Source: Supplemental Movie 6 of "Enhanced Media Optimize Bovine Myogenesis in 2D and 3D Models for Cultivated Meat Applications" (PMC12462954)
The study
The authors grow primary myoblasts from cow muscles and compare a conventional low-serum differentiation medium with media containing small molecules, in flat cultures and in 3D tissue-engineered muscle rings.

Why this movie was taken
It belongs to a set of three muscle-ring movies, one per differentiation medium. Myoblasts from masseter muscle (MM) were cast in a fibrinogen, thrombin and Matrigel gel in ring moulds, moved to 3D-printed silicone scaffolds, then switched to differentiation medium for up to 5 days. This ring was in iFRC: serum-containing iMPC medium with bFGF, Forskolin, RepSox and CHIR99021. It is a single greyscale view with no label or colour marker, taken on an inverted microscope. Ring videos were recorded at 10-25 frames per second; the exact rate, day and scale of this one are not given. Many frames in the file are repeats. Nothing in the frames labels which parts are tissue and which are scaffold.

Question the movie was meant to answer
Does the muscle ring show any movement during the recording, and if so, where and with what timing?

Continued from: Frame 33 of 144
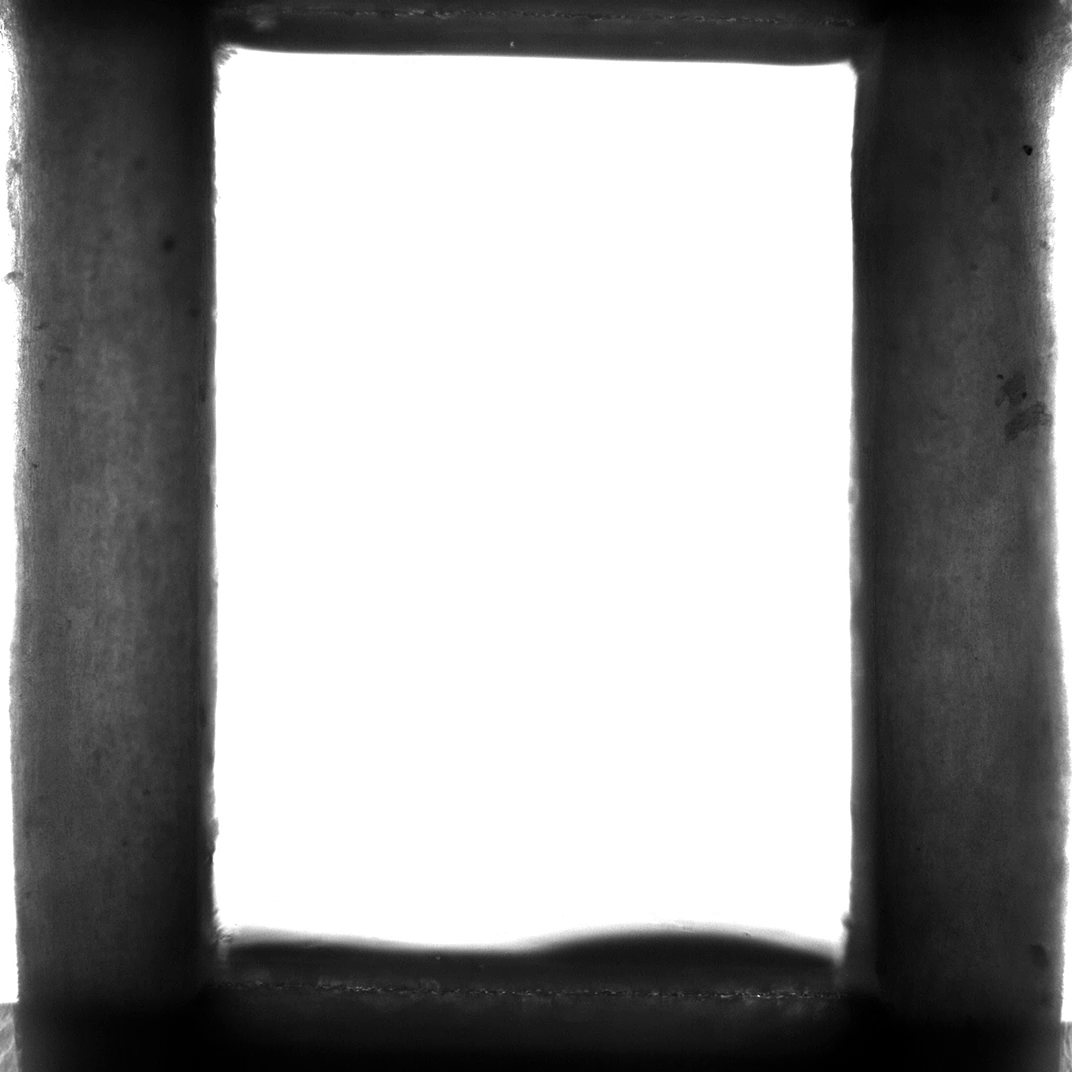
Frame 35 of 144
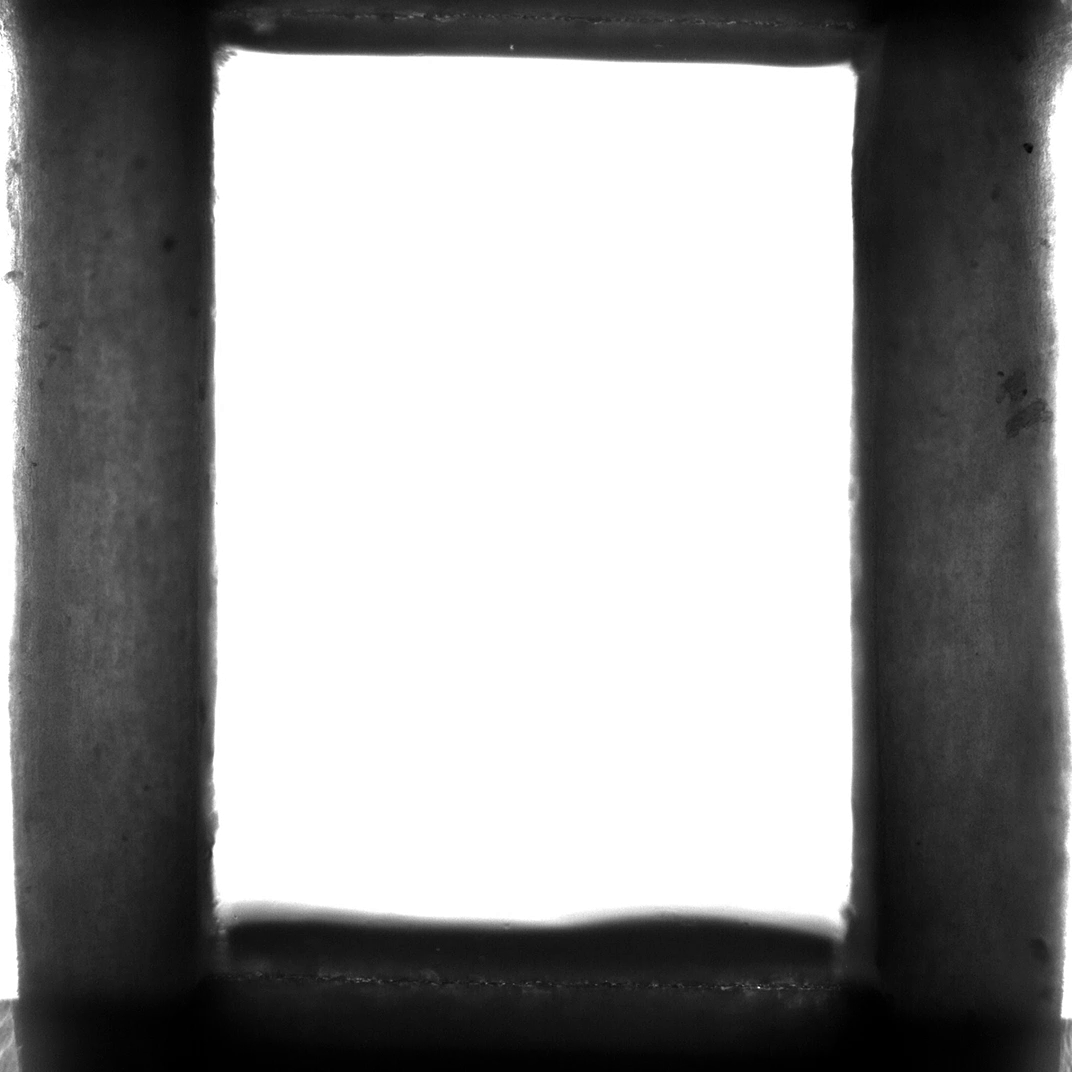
The ring shortens for a third time, so its myotubes have probably been reactivated soon after the last relaxation. The new event is already under way in frame 34: the upper crossbar edges into the opening and the upper and middle parts of both arms shift toward the upper anchor, while the lower crossbar's inner edge has hardly moved. By frame 35 that edge has jumped inward, its rim has thickened, and the upper crossbar is already easing back. Marks low on the arms now move most and those near mid-length about half as far, as a pull between unequally yielding anchors would produce.

The upper end's lead could mean that activation or force starts there. However, both arms change at the same level together, so a camera reading its rows in sequence explains it at least as well.

The onset comes about three frames after the last, following a far longer quiet stretch. This close pair could reflect spontaneous burst firing or external stimulation, neither of which is visible. Quick re-shortening implies that calcium release and cross-bridge cycling can restart rapidly. The twitch in the frame 33 note may belong to a short run. Repeated mechanical disturbance is less likely, though not excluded.

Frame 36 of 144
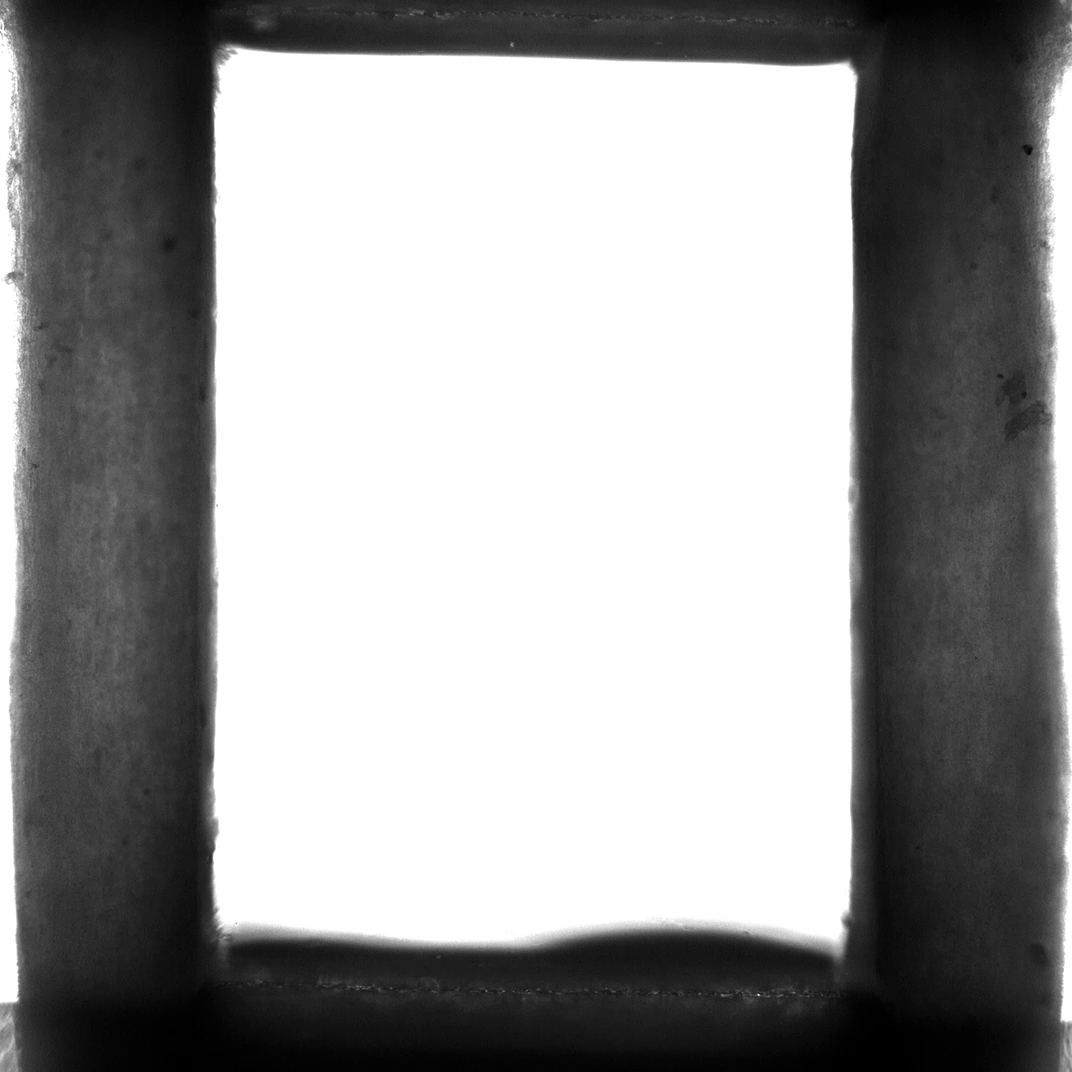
The ring lengthens again at once, so its third shortening also looks like a brief twitch, and the close pair did not fuse into a sustained contraction. The lower crossbar's inner edge recedes and its dark rim thins in one step, the upper crossbar edges the opposite way, and marks low on the arms follow outward while the uppermost ones barely move. The fall looks abrupt beside the previous event, but frame 35 had probably already caught this twitch just past its peak, since the upper end was easing back. The difference therefore need not mean that force fell sooner.

Most simply, the sarcoplasmic reticulum is reclaiming calcium, cross-bridges are detaching, and the stretched matrix and holder recoil. A speck within the lower rim moves less than the edge beside it, and the edge's hump becomes more pronounced, which supports tilting or rolling of the anchor or tissue wrapped around it. Edge travel therefore probably overstates true muscle shortening. Repeated, similarly directed cycles favour active myotubes, but cannot distinguish spontaneous firing from stimulation.

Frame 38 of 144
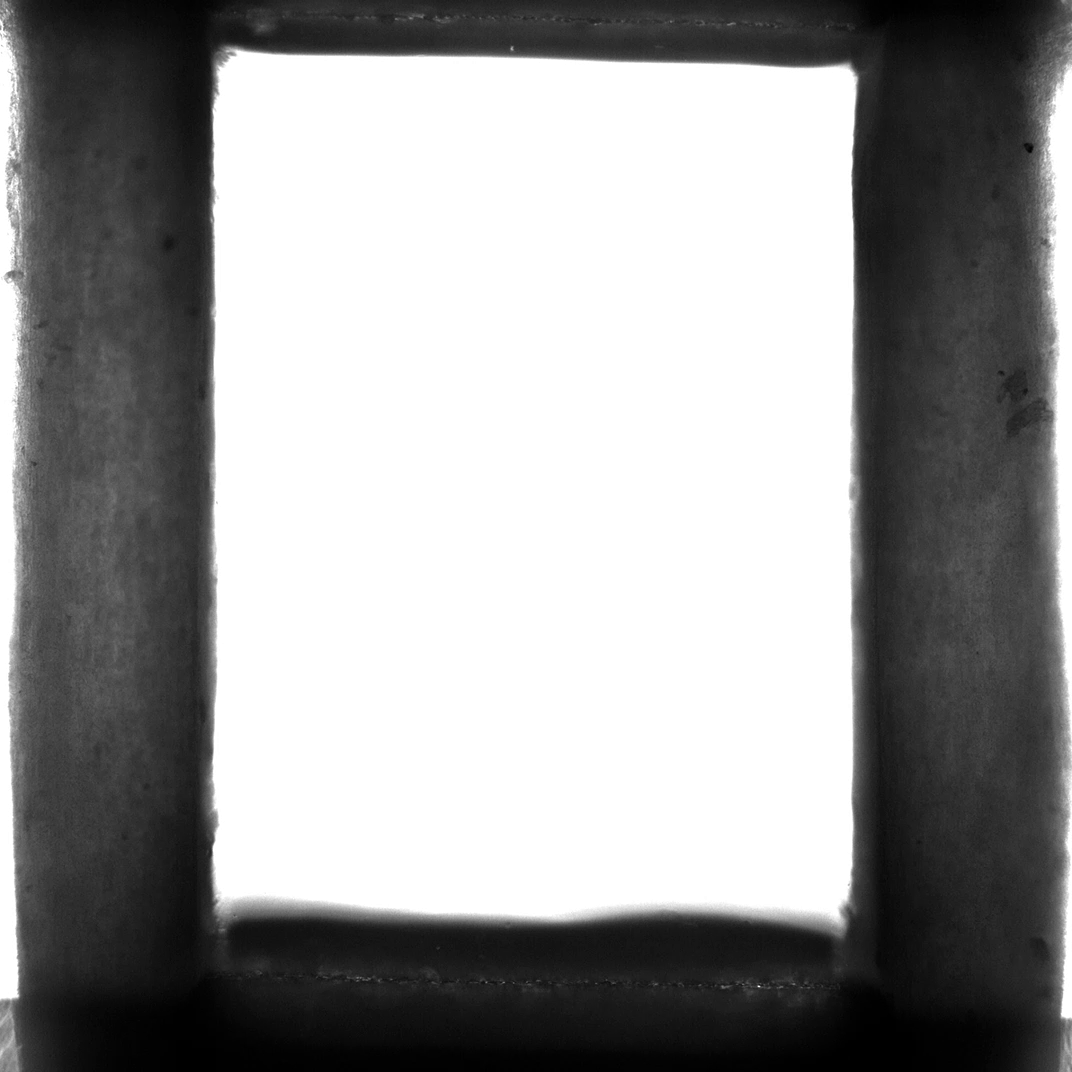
The ring shortens for a fourth time, so its myotubes have probably been activated again before the last relaxation had clearly finished. In frame 37 the lower crossbar's inner edge still recedes slightly, yet the upper parts of both arms have already begun to shift toward the upper anchor and the upper crossbar has started inward. By frame 38 the lower edge has jumped into the opening and its dark rim has thickened, with marks low on the arms shifted most and those near mid-length roughly half as far.

The close pair is now a run of three, with onsets at about frames 31, 34 and 37. The ring lengthens between them, so calcium reuptake and cross-bridge detachment probably outpace reactivation enough to prevent a fused tetanus. The similar spacing, a little over three frames, suggests a burst after a long silence, from spontaneous firing or unseen stimulation. Repeated knocks become a less convincing explanation. The edge's trough advances more than its hump, again fitting local rolling or deformation at this anchor.

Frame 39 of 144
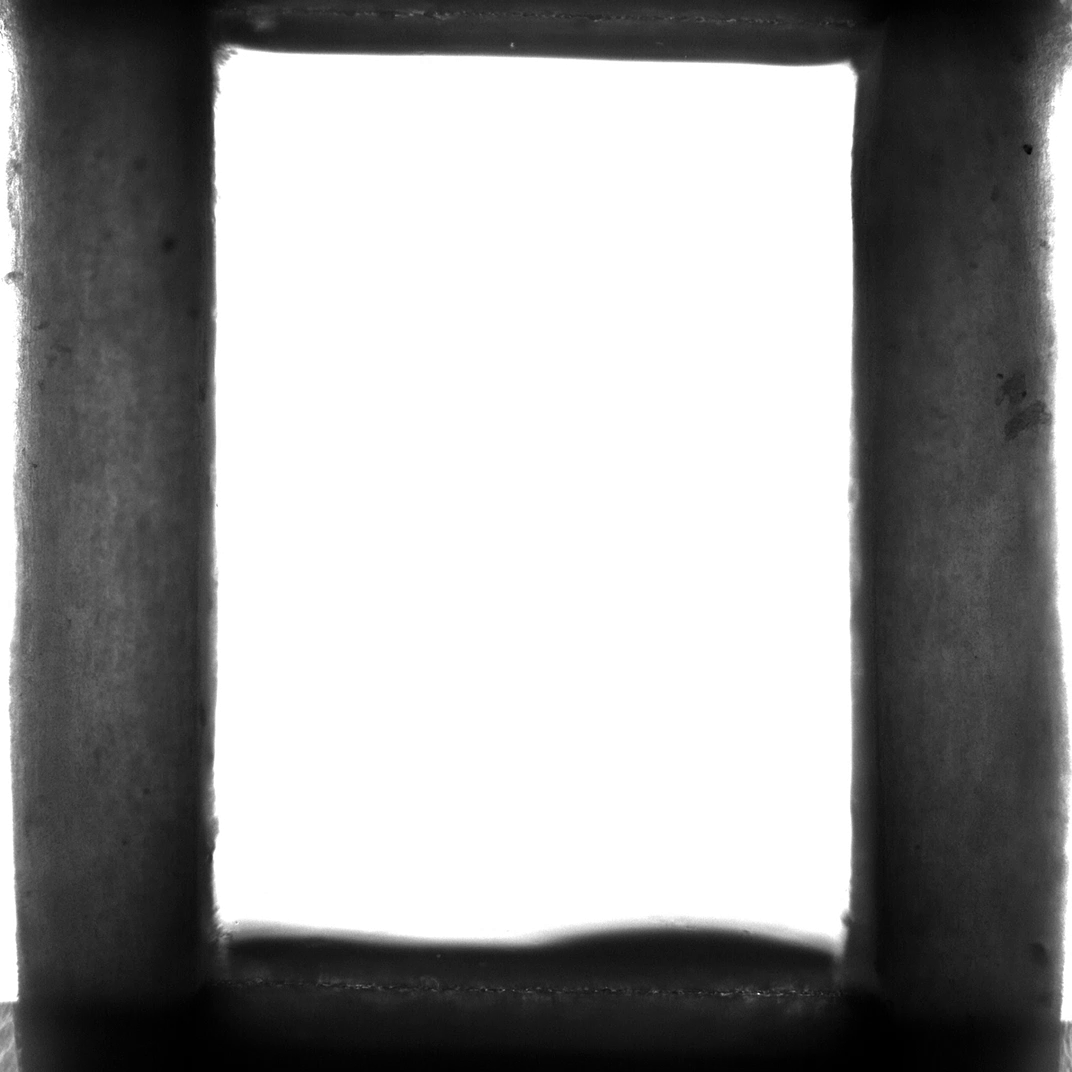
The ring lengthens straight after its fourth shortening, so this contraction too looks like a brief twitch, and the run still has not fused into a tetanus. The lower crossbar's inner edge recedes and its dark rim thins in one step, while the upper crossbar edges the opposite way. As in the third event, no second near-peak frame appears, so force probably falls soon after its peak as calcium is reclaimed and cross-bridges detach.

Marks low on the arms move outward about a quarter as far as the edge, the grainy scaffold line nearly two-fifths as far, and marks near mid-length somewhat less than the low ones; the uppermost barely move. The arms' true length change is therefore probably closer to that smaller displacement, of the order of 1% of their length, with rolling or local deformation at the anchor magnifying it at the edge. The repeated direction and form of recoil fit coordinated myotube activity, but whether this twitch ends the burst, and what triggers it, cannot yet be seen.

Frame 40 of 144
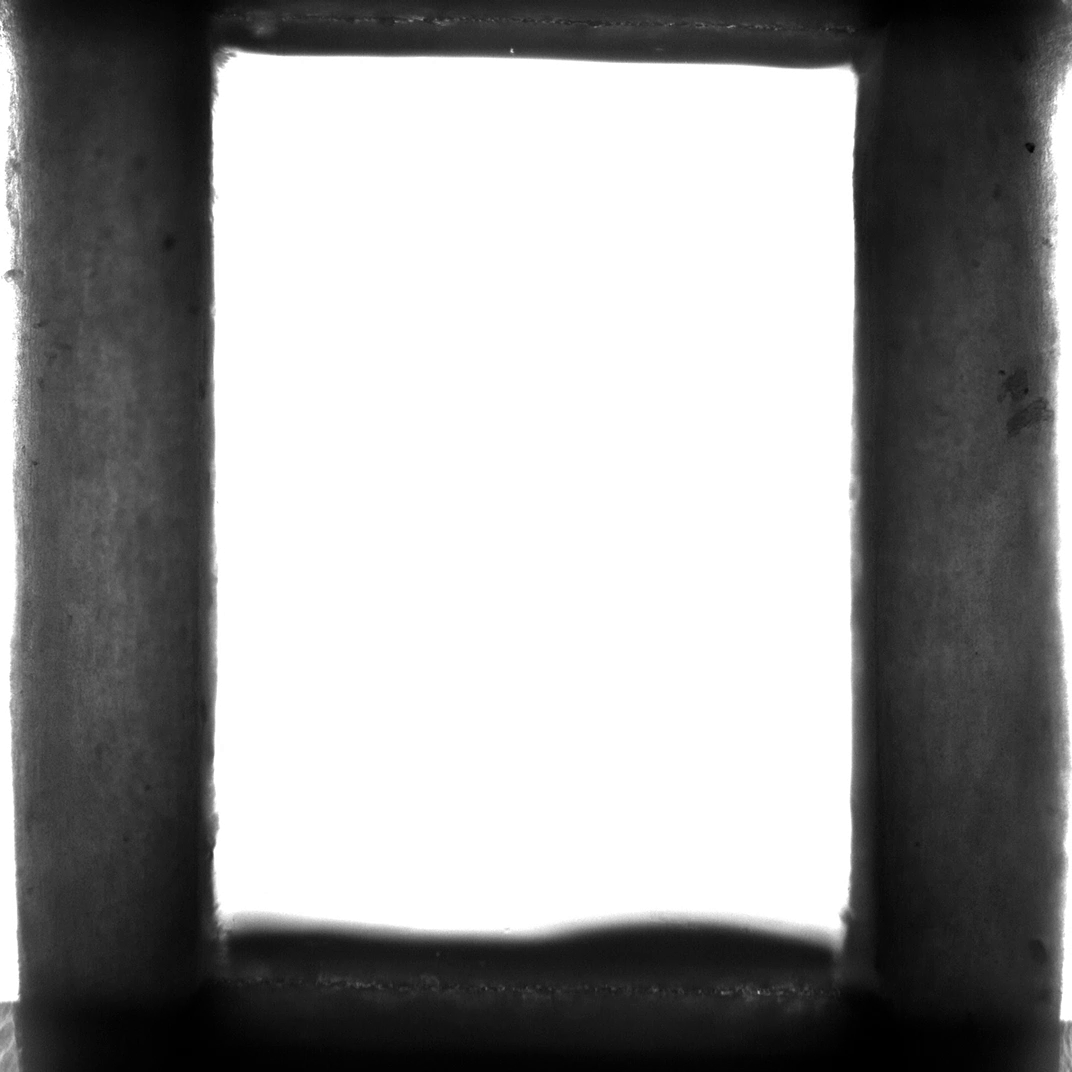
The ring begins to shorten again just one frame after its last recoil, so its myotubes have probably been reactivated before they fully relaxed. The lower crossbar's inner edge moves back into the opening and its dark rim thickens, while the upper crossbar edges toward it. Marks along the arms shift clearly toward the upper anchor, those near mid-length more than those lowest down. Both ends closing together argues against drift.

The lower edge's movement is modest beside the earlier abrupt jumps. Because the middle of the arms and the upper crossbar have already shifted about as far as in earlier peaks, and the grain at the anchors is smeared by motion, this is most simply the rise of a twitch caught partway. A weaker response or elastic rebound of the holder is less likely.

The run now continues, with onsets at about frames 31, 34, 37 and just before 40. This last gap is somewhat shorter than the two before it. Calcium release may therefore be starting to overlap with reuptake, which could lead to partial summation, though one short gap shows no trend.

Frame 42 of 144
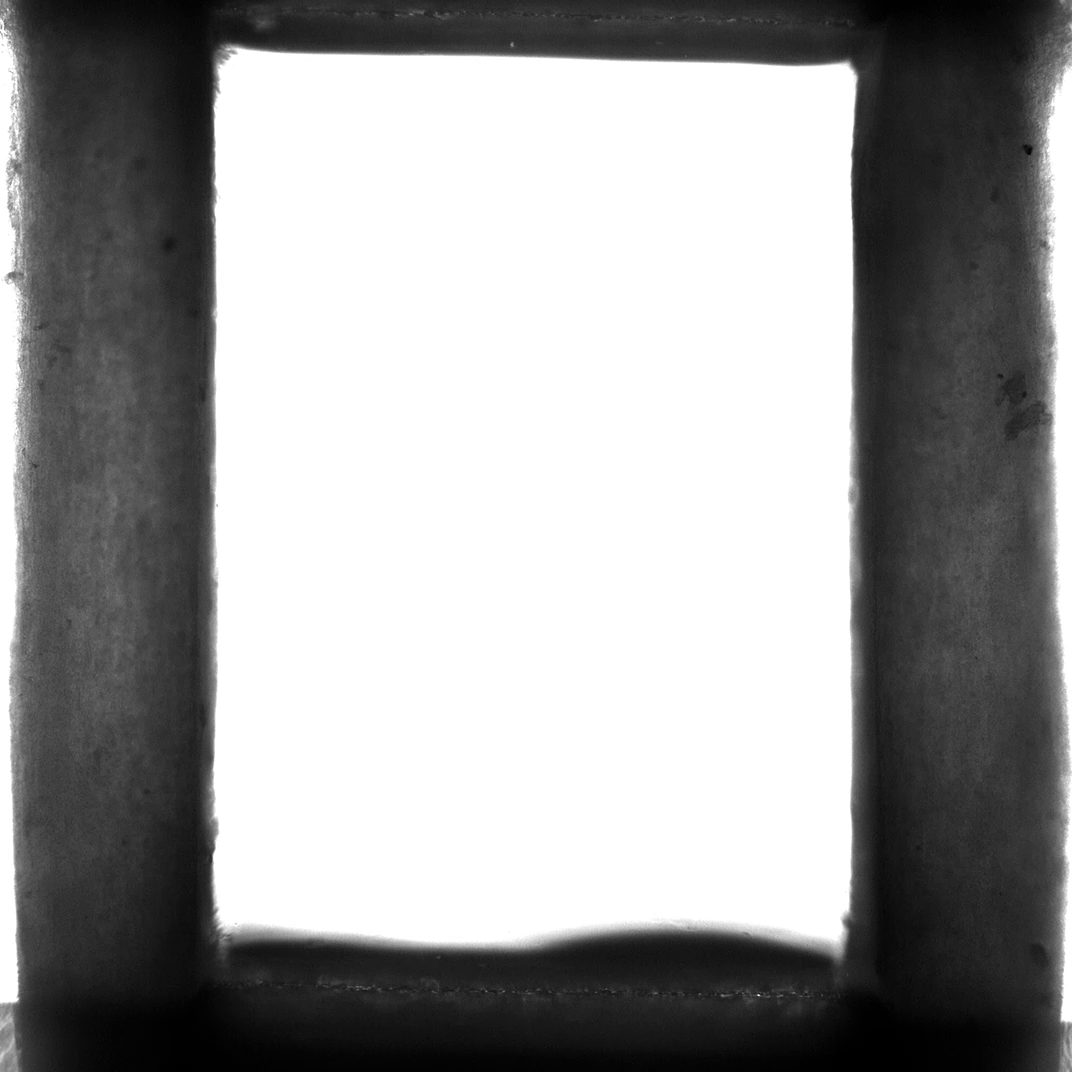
The ring completes its fifth shortening and relaxes again, so the small movement at frame 40 was most likely the early rise of a twitch. By frame 41 the lower crossbar's inner edge stands further into the opening, but the upper crossbar has already edged back and the upper and middle parts of the arms are recoiling. By frame 42 the lower edge has also withdrawn past its frame 40 position and the dark rim has thinned. Elastic rebound now looks unlikely, because the movement grew before it reversed.

The two-step rise need not mean slower force development; the camera probably sampled it once during the rise and once just after an unseen peak. As the sarcoplasmic reticulum reclaims calcium, cross-bridges would detach and the ring recoil. This prompt lengthening shows no fusion into tetanus despite the shorter gap, although partial summation is not excluded. A speck within the rim moves less than half as far as the edge, again indicating rolling or deformation at the lower anchor.

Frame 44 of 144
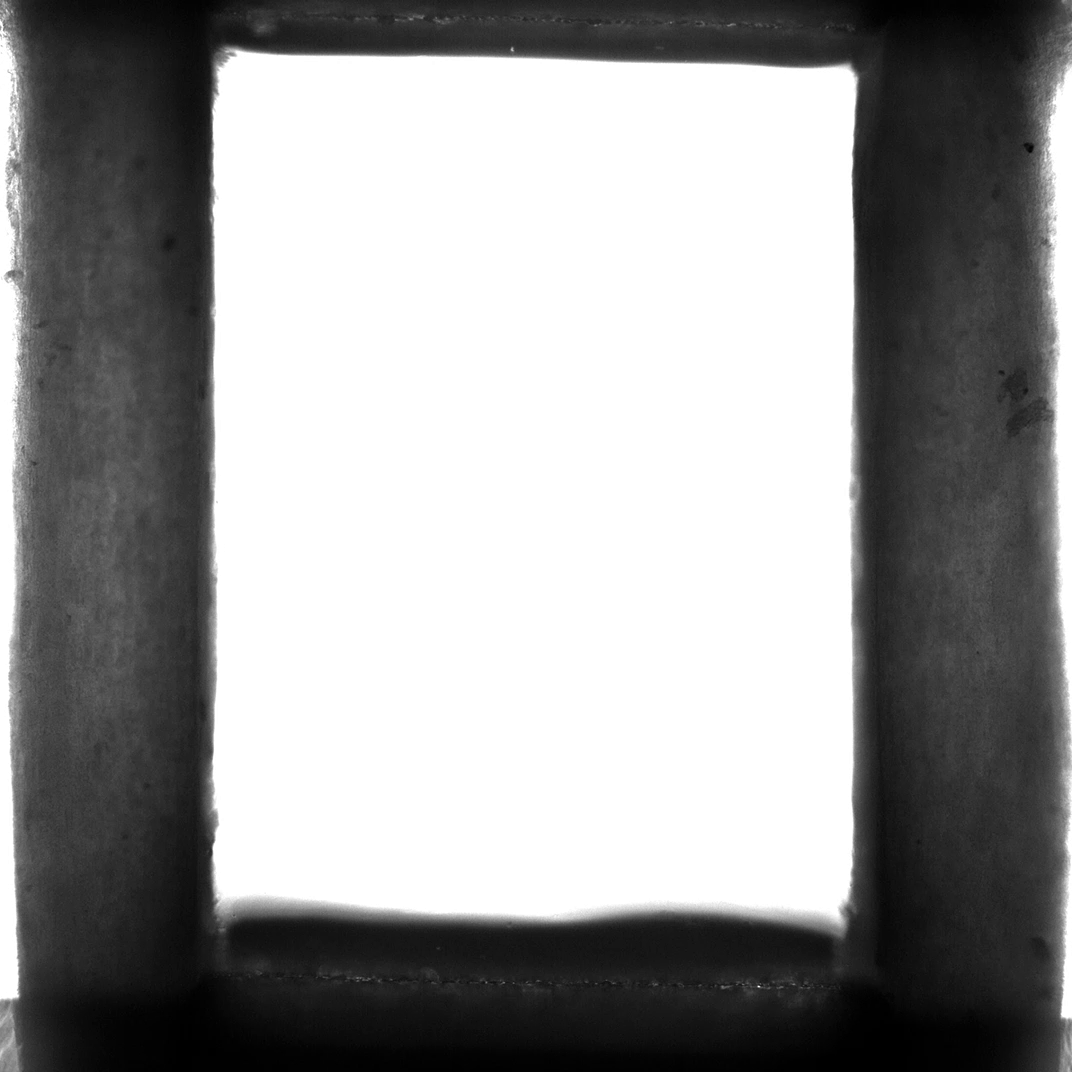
The ring shortens for a sixth time, so its myotubes have probably fired together again after a little more relaxation. The lower crossbar's inner edge recedes slightly through frame 43, then by frame 44 jumps well into the opening while its dark rim thickens. The upper crossbar edges toward it and marks low on the arms move inward, as in a pull along the arms. The rim speck and grainy scaffold line again move well under half as far as the edge, whose trough advances more than its hump.

Onsets now fall at about frames 31, 34, 37, 40 and 43, so the frame 40 note's hint of a shortening gap, building toward summation, does not continue. The longer gap probably allowed more calcium to return to the sarcoplasmic reticulum before the next release. Allowing for where in the twitch each frame falls, the gaps stay near three frames, roughly 2.5 to 3.6, so this is a fairly even run with some jitter. That fits spontaneous burst firing, but slightly irregular sampling of paced twitches could look similar, and no stimulus record is visible.

